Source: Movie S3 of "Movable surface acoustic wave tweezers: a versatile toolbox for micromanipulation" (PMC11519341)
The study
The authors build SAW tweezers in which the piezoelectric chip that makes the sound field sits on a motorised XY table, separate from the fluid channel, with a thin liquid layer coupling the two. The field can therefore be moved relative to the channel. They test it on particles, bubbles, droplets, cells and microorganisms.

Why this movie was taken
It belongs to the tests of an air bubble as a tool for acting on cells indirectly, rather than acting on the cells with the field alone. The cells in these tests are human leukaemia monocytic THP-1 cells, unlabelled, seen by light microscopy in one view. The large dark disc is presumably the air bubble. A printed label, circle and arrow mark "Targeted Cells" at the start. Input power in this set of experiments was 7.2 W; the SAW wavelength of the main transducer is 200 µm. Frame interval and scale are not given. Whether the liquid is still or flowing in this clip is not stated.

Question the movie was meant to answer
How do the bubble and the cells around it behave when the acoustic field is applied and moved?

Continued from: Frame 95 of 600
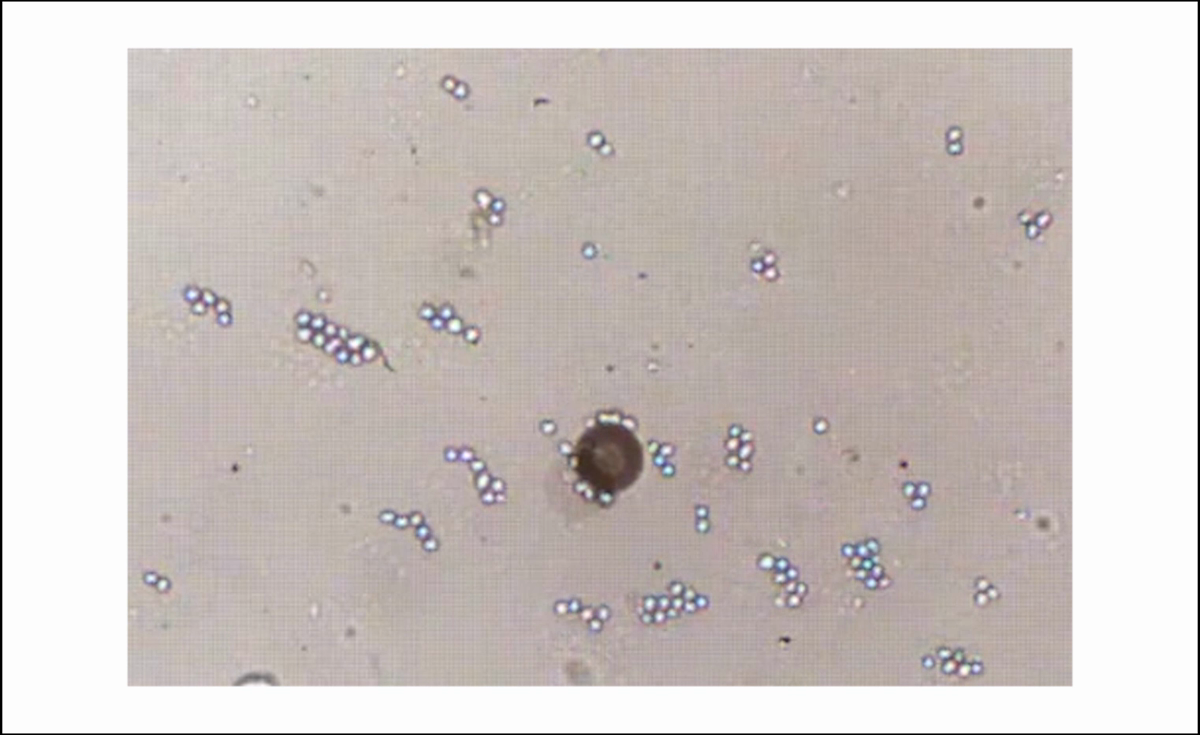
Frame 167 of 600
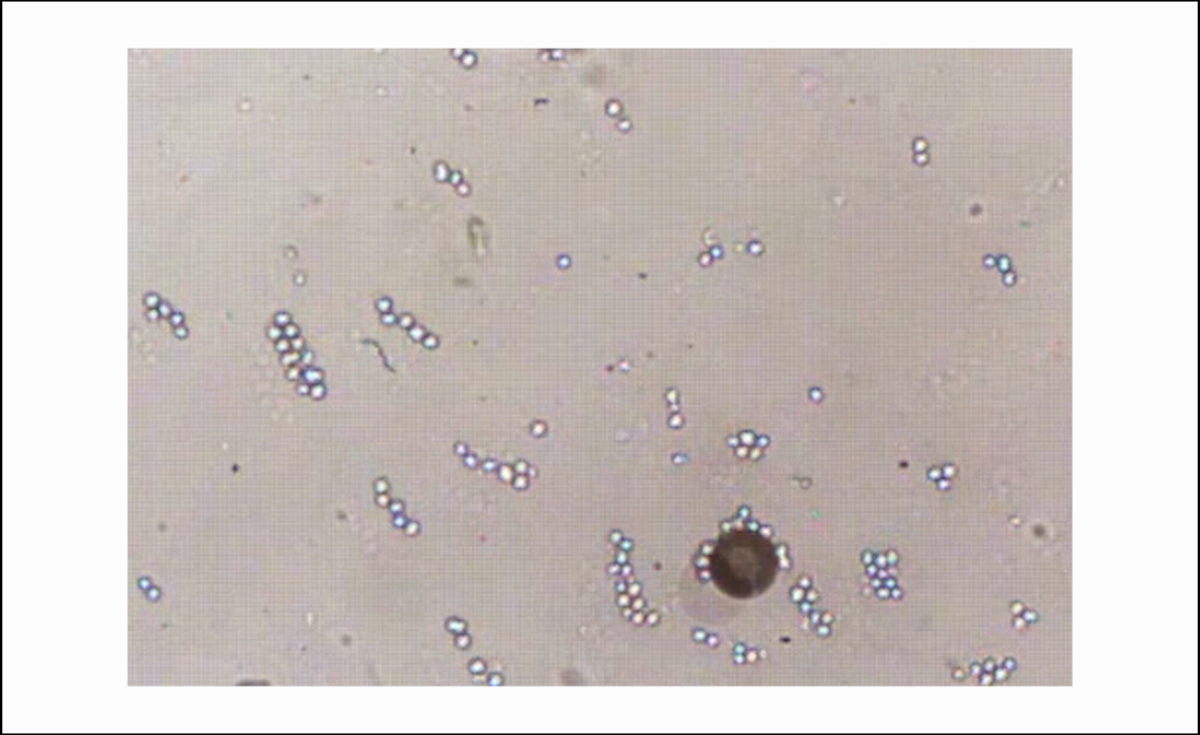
The bubble is steered through a right-angle turn, and the turn reshuffles its captured THP-1 cells. It travels about nine cell diameters onward, pauses apart from a slow creep, then moves about seven diameters sideways and stops. Before the pause it reaches the small targeted group and takes its cells onto the rim. During the turn, captured cells gather on the new rear and flanks, leaving the new leading rim bare. This strengthens the idea that drag or streaming sets their position, while a weaker attraction holds them.

That hold has limits. A chain peels from the former trailing rim and about three cells stay behind. The next group, which was never inside the printed circle, links briefly to the upper rim, is also left and packs into a rounder cluster.

A pair ahead of the turn swings through about a right angle yet drifts only one to one and a half diameters before the sideways run. It then advances nearly six without visible contact as the bubble approaches, so bubble motion probably drives that advance. Elsewhere, two groups join into a chain that later steepens beside the bubble, and distant groups rotate even during the pause. The field or wider streaming therefore probably acts independently of bubble travel.

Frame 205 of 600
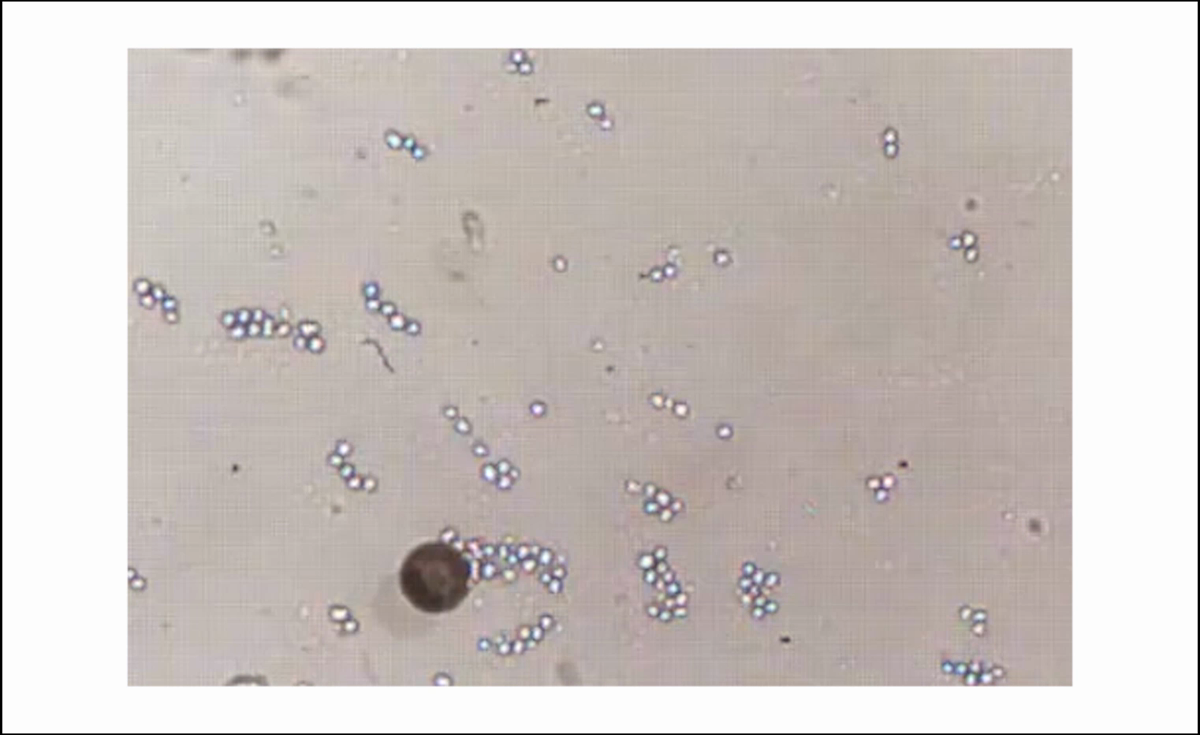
The bubble now makes another right-angle turn, and the THP-1 cells it carries stream out behind it. After a pause it travels about twenty cell diameters in bursts. Captured cells shift from the upper rim and flanks to the new rear, forming a tail at least six cells long. They keep in contact with the rim and one another, so drag probably draws them out while local attraction or adhesion still holds them.

The bubble also splits a chain in its path: upper cells join the rim, while about eight lower ones slide around it and stay behind. Behind the bubble, two loose sets merge into an arc, and cells above its track close inward, as displaced liquid could cause.

Most cells nearly stop during the pause, so their motion depends more on travel than I suggested. Yet late on, a cluster far behind advances about 3.5 diameters while the nearer arc barely moves. A simple bubble wake cannot explain that; the travelling field probably contributes.

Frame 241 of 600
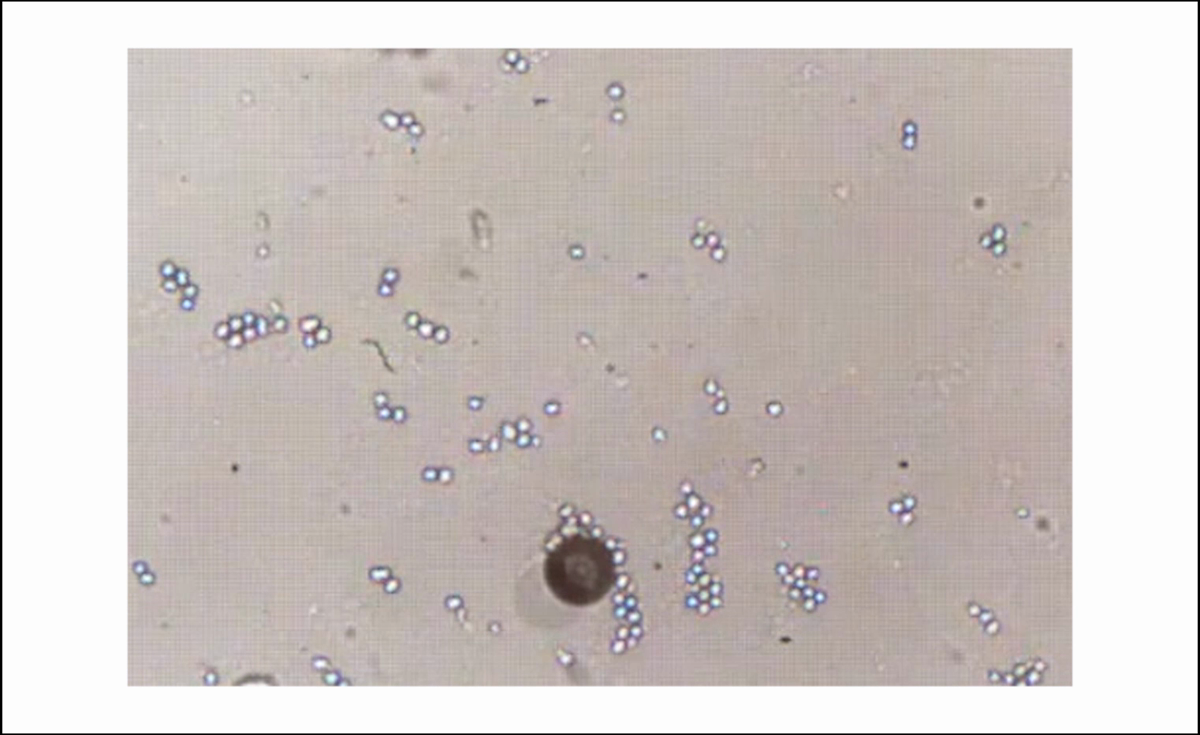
The bubble reverses direction, and its tail breaks before it has travelled appreciably. As the bubble stalls, the outer tail cells part from those at the rim and join the chain left below, forming one long arc. Travel drag is therefore unlikely to be the main cause; streaming or the acoustic field probably separates them. My earlier picture of the whole tail being held to the bubble was too strong.

The bubble then creeps a little over one cell diameter, about half of it a shift of the whole channel that the cells share, before surging roughly eight to nine. It overtakes the arc, whose cells advance only four or five: upper cells meet the new leading flank, while lower ones hang beyond it. Retained THP-1 cells swing into a cap on the upper rim, again fitting weak attraction that lets flow reposition them.

Ahead, two groups link into a loose column without bubble contact. Chains elsewhere split during the creep, weakening the claim that cell motion depends mainly on bubble travel.

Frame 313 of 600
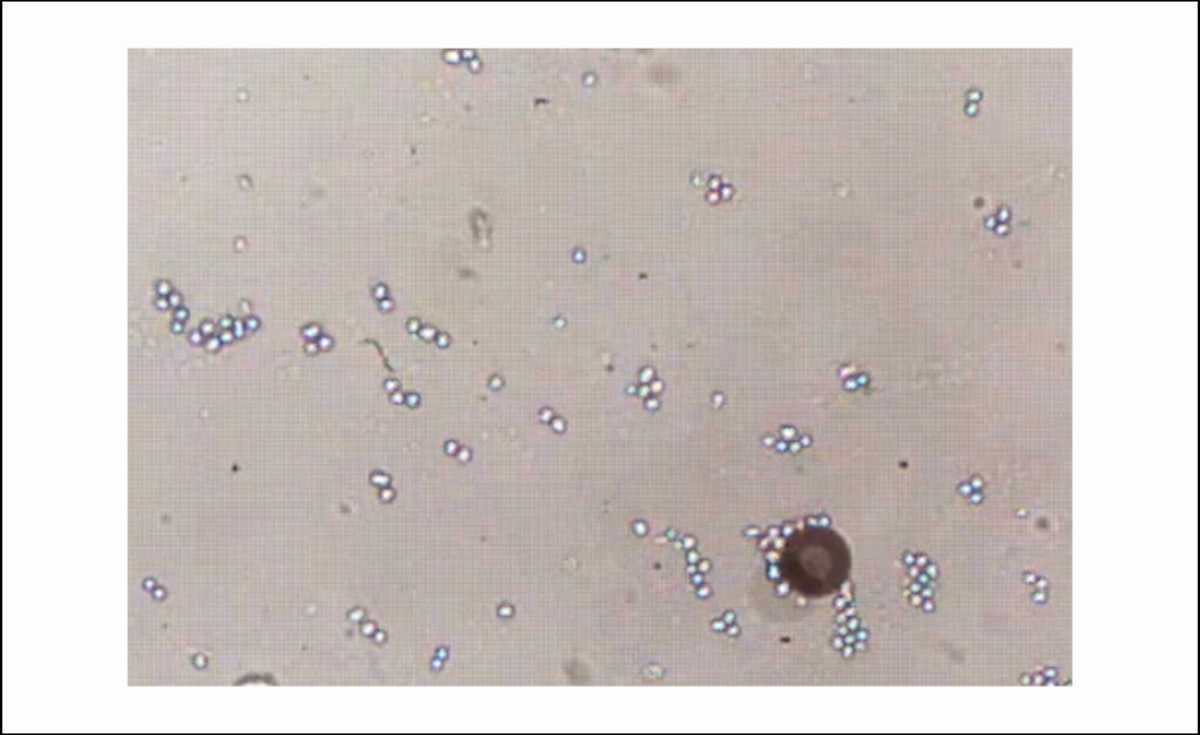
The bubble keeps moving in the reversed direction and sorts the THP-1 cells it meets: a few remain on its rim, and most slip past. Over about sixteen cell diameters, its captured cap spreads from the upper rim onto the trailing side. The leading face stays largely bare, again fitting weak attraction within a stronger flow.

The arc on its lower leading flank breaks early. A few cells seem to stay at the rim, and most fall behind, where some join nearby cells in a chain.

The loose column ahead divides before visible contact: its upper cells swing outward and stay behind, while the lower ones advance about ten diameters and finally hang from the leading flank. Liquid parting around the bubble, or streaming, would produce this. The next group advances about eight diameters untouched, stretching into a column.

Yet one group far behind drifts about six diameters sideways, away from the track, so wider streaming or the field probably acts there too.

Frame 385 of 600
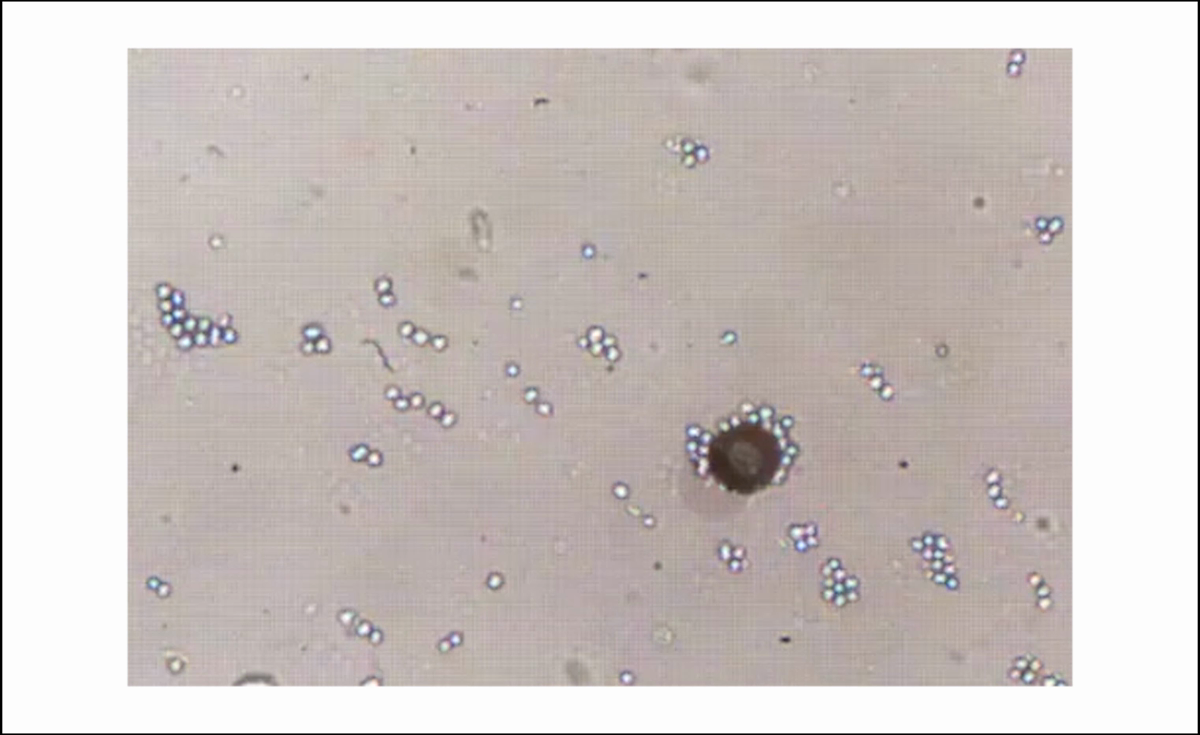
The bubble collects THP-1 cells by doubling back and then turning. After a pause it retraces about nine cell diameters, driving the abandoned chain about five ahead of it. When it reverses again, the chain links to its rim and splits: the lower cells join, while three upper cells stay behind as the bubble goes back about six diameters. Attraction or inward flow can therefore recover shed cells. The group hanging from the former leading flank detaches during the backtrack.

The bubble then turns and travels about seven diameters, catching a five-cell group that advances only slightly before contact. Captured cells now crown the leading rim and flanks, leaving the rear largely bare. My rule that travel sweeps cells rearward was too general; streaming or the acoustic field probably also sets their position.

Several groups follow behind, as liquid closing in or streaming could cause. Far away, two clusters pack into one arc, which bubble contact cannot explain.

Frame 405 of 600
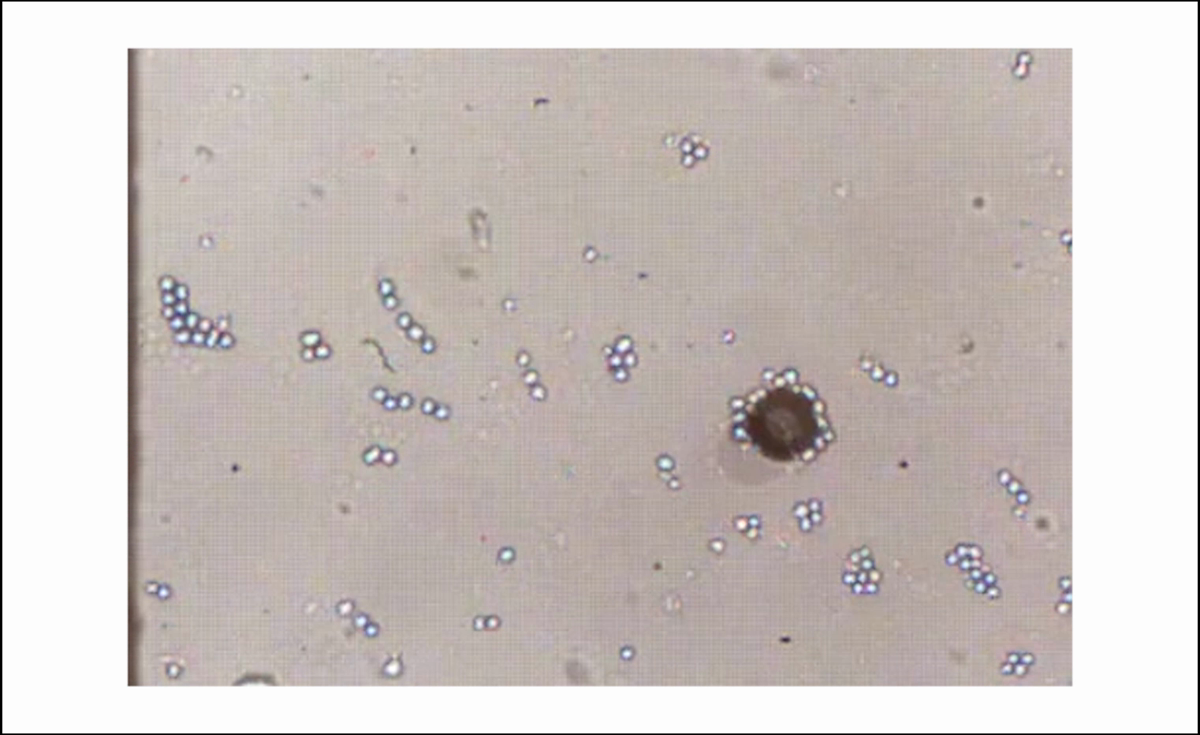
The bubble holds still for most of this interval while its captured THP-1 cells settle more closely around the rim, so their attraction does not depend on travel. The two-deep cap on one flank flattens and cells on the other extend down the side. The bubble then moves diagonally about three and a half cell diameters. The captured cells keep pace, and the lower rear stays largely bare, so this short move does not sweep them rearward.

Free cells also rearrange during the pause. A loose set behind the bubble advances about one and a half diameters and contracts, a nearby group stretches and later sheds one cell, and a distant pair links to a trio as a chain. Viscosity stops passive flow almost at once at this scale, so streaming or direct acoustic force probably persists while the bubble is held. This further weakens the claim that cell motion depends mainly on bubble travel.

Once travel resumes, the loose set and several distant groups shift along with the bubble, while the uppermost cluster barely moves, so the drive remains uneven.

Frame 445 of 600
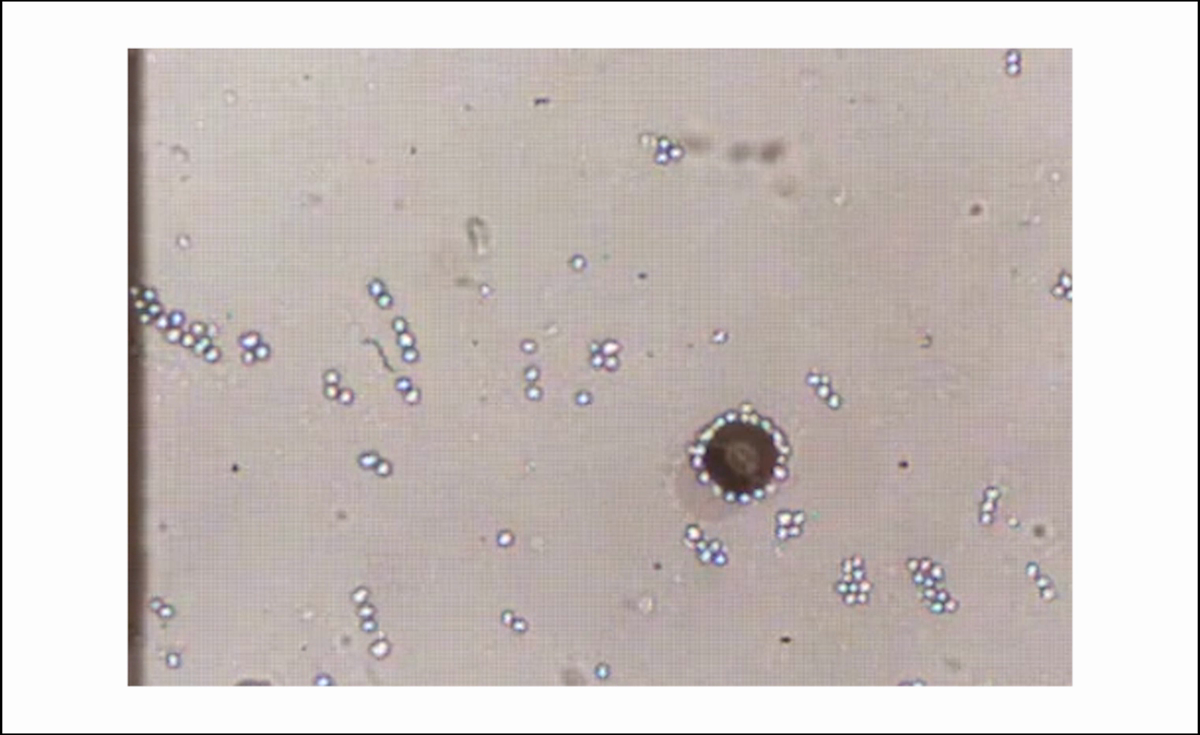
The captured THP-1 cells rearrange from caps into a nearly complete single-layer ring around the bubble. While the bubble holds almost still for over half the interval, the double layer on one flank thins and cells spread along the other. As the bubble then moves about two cell diameters sideways, cells fill the bare lower rim. They stay spaced around it during a further diagonal move of two to three diameters, even on the leading side. Attraction toward the surface, by scattered sound or streaming, probably outweighs cell-cell cohesion and lets the cells slide along the rim. A bare leading face is therefore not a fixed result of travel.

The bubble does not copy the chip here. Blurred marks probably on the chip descend about seven diameters with almost no sideways shift, and most of the bubble's sideways move comes during their faster descent; only afterwards does the bubble descend too. It may slide along a slanted acoustic trap or be carried by streaming.

Free cells also regroup during the pause: a pair joins a trio below the bubble without touching it, and a chain far behind breaks, its pair settling beside another chain. The large distant arc straightens, while a small cluster approaches it by about four diameters during both pause and travel. Wider streaming or direct acoustic force still fits best.

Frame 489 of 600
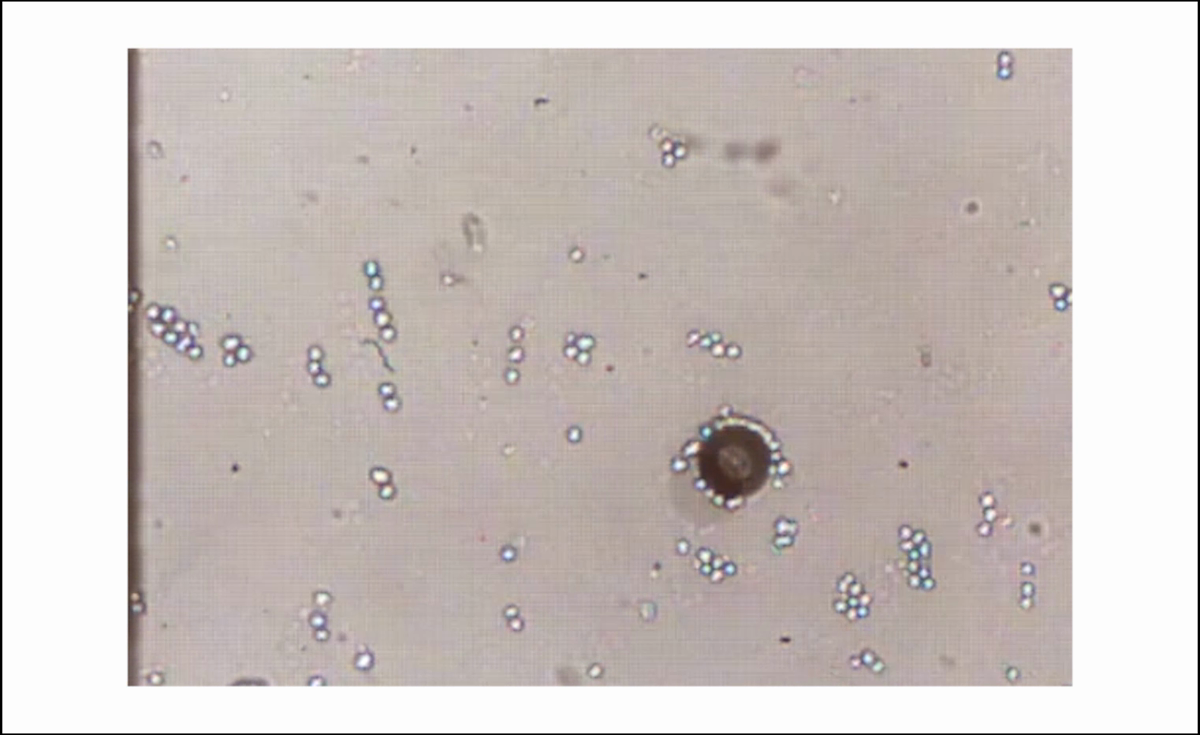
The bubble is held nearly still, shifting only about half a cell diameter, yet both its captured THP-1 cells and free cells keep rearranging. The captured ring proves temporary: cells crowd the upper rim, a gap opens on the lower rim, and a few now sit just outside the first layer. My view that attraction to the surface outweighs cell-cell cohesion was too simple; local streaming probably keeps redistributing loosely held cells.

A trio above the bubble travels about seven diameters past it, most rapidly late on, and links to a single cell as a chain without touching the rim. A nearby single moves a different way, about two and a half diameters. Such unequal paths beside a stationary bubble fit local streaming or direct acoustic force.

Farther away, several chains on both sides of the bubble turn or straighten toward a similar upright axis, and a pair and trio nearly line up. The held field may be orienting them, though streaming shear could too. Another chain sheds its largest cell, and the chain above the bubble lies crosswise, so alignment is incomplete.

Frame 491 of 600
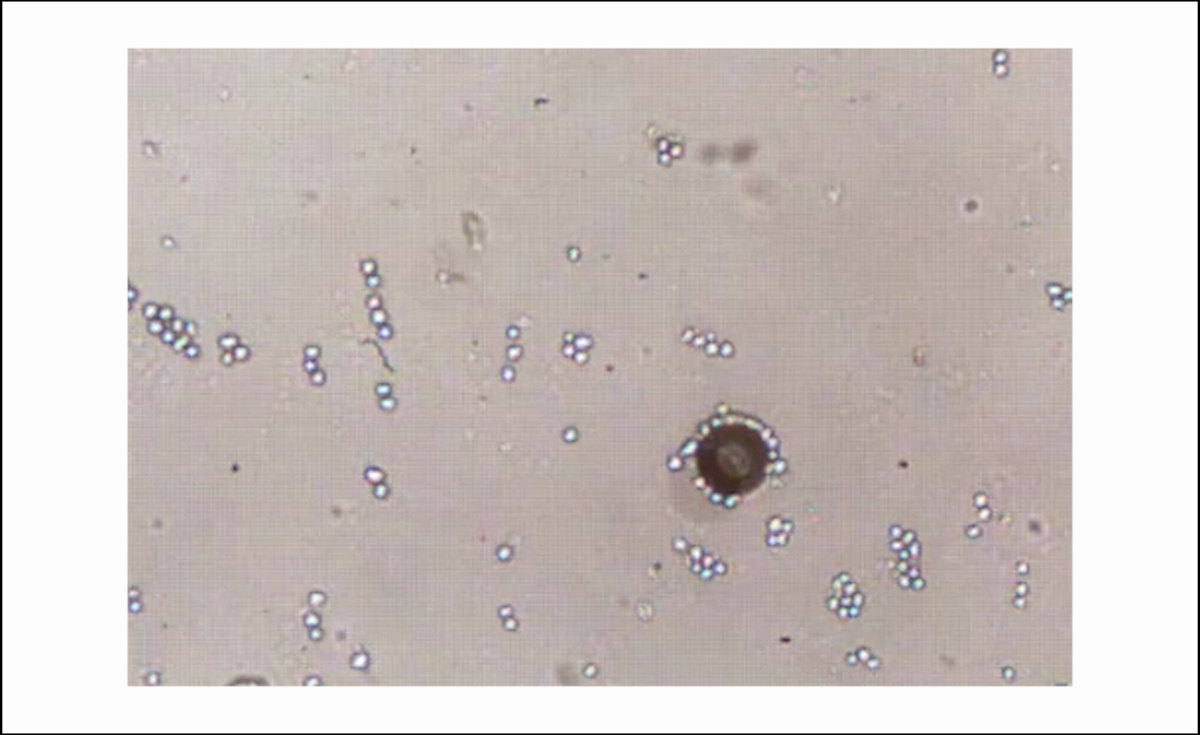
The chip now starts to move, but the bubble does not yet follow it. The transducer's dark band leaves view and blurred marks, probably also on the chip, move about one and a half cell diameters. The bubble shifts only about a fifth of a cell diameter, little more than a mark fixed to the channel, so it has hardly moved through the liquid. It may lag until the displaced field pulls hard enough, or be held briefly by a channel surface. This agrees with the loose coupling seen when the bubble left the chip's path on its way to this position.

Most free THP-1 cells drift in the chip's direction by about a quarter to a third of a diameter, mainly in the second half. Up to about half of this may be the channel shifting as a whole, as it did at earlier reversals. Several groups on the side opposite the direction of travel move farther, up to roughly 0.7 diameter, and one below the bubble closes on a neighbouring single cell. Since a shared shift cannot change spacing, streaming or direct acoustic force probably moves these cells. The captured cells largely keep their places on the rim.

